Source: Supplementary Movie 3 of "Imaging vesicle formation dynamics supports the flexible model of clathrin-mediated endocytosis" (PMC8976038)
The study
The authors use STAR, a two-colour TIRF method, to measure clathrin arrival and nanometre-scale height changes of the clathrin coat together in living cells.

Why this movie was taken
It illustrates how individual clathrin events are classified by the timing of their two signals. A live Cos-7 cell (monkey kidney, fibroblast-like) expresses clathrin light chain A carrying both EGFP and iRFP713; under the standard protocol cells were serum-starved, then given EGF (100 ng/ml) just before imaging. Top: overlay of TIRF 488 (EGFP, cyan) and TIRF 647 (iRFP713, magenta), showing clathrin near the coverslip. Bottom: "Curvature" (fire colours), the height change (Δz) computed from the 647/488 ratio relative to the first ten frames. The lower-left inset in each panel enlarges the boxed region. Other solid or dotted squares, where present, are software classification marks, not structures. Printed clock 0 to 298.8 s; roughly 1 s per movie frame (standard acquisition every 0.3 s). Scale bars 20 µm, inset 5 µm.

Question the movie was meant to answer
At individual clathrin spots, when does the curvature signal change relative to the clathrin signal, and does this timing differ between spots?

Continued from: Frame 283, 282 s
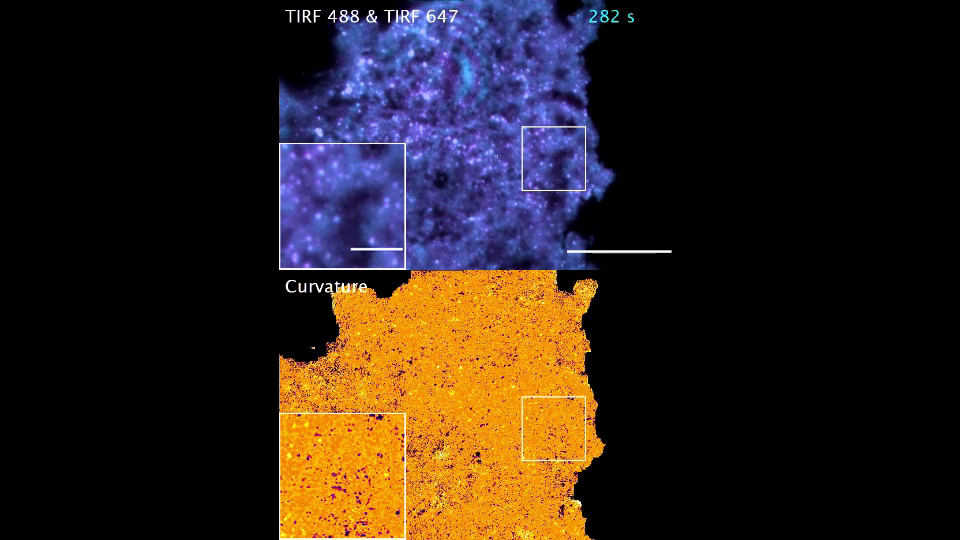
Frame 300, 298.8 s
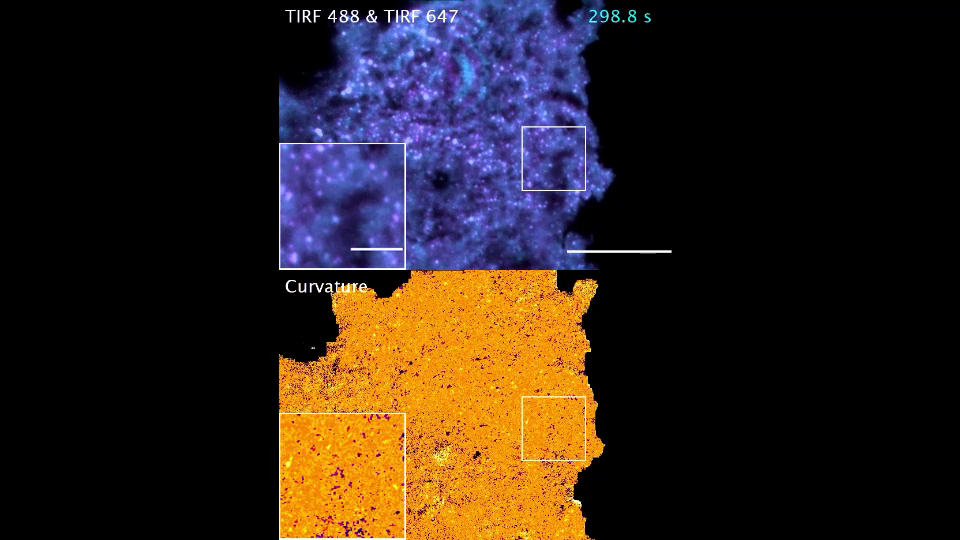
Clathrin coats remain abundant as the recording ends. The last three tracked sites finish early: at least one lasts to 285 s and none remains by 288 s. The later absence of marks need not mean that initiation has stopped. Classification probably requires a complete event, so coats still assembling at the end would go unmarked, and falling mark numbers late in the movie are weak evidence of reduced initiation.

Near the cell edge, the lobe that lifted beside one of the close pair keeps its height until about 293 s, some 10 s after most of its clathrin has gone. That order, with the lift outlasting the coat, fits a bent coat leaving, although a dimming site also gives a less reliable ratio. Other puncta persist, consistent with coats of mixed age, and one in the middle of the region is bright and raised at the end. Height drops at this region's lower margin come and go, so they do not report scission.

The persistent interior height rise is roughly 3 µm wide and lies along one flank of the round patch, with a fall on the other flank; the patch now keeps only about a tenth of its starting clathrin signal. It is far larger than one pit, so broad membrane separation or a ratio artefact is likelier.

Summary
Clathrin triskelia, recruited by adaptors such as AP2, assemble into coats that normally bend membrane into vesicles. Dynamin then cuts the vesicle free and Hsc70 with auxilin strips the coat. In this Cos-7 cell, coats of many ages cover the adherent membrane at 0 s and remain abundant at 298.8 s, with individual sites turning over out of step. Near the cell edge, marked sites last from about 6 to 57 s: dotted ones about 25 s (11-35 s), 30 s (18-47 s) and 57 s (91-147 s), most solid ones about 6-17 s. Several unmarked coats there lift and then lose clathrin and height together (for example 68-96 s, 156-168 s and 204-216 s), consistent with vesicle release and uncoating. Other bright coats only dim in part: the lower one weakens after 65 s, recovers after 100 s and weakens again after 217 s without disappearing. No cargo, dynamin or auxilin is labelled, so release is inferred rather than seen.

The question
The timing of the two signals does differ between spots. At some coats near the edge, height rises with clathrin within about 1-4 s (about 76 s, 156 s, 204-208 s and 230 s). At others clathrin comes first: one coat stays flat from about 114 s until it lifts near 148 s, another lags by more than 10 s (before 192 s to 194 s), and the dotted site of 91-147 s grows as bright as the brightest coats with almost no height rise in the map. The legend names the same split: solid marks are constant-curvature events, dotted marks flat-to-curved and small dotted marks nucleation, in which bending comes first. A later study describes all three modes in Cos-7 and endothelial cells (PMC10802377). At several marked sites the map shows no rise clear of the noise, so their class cannot be checked here, and no clear case of height leading clathrin was found. Clathrin-rich spots show strong height rises about three times as often as nearby membrane, but falls are as common there, so single rises need a matching clathrin change to be trusted.

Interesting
A round clathrin-poor patch opens in the interior: its signal falls steadily to about a tenth by 298.8 s. From about 175-187 s a height rise, finally about 3 µm wide, lies along one flank and a fall along the other. The membrane may be lifting off the coverslip, or an organelle pressing down may exclude clathrin. I am sure of the clathrin loss but not of the height, because dim areas give unreliable ratios and paired opposite changes can come from a small offset between channels. A uniform membrane dye with interference reflection would test it.

The cell edge beside the lower part of the enlarged region advances about 2 µm by 298.8 s, while the edge just above it hardly moves, so this is a local protrusion. EGF may be driving actin assembly. I am sure of the advance, not of its cause; an actin marker with and without EGF or Arp2/3 inhibition would test it.

The same spot beside the clathrin-poor furrow hosts two short coats, at about 20-36 s and 68-96 s, each rising in clathrin and height together. It may be a local hot spot with retained adaptors or cargo. Two events could be chance; imaging AP2 and EGF receptor there would test it.

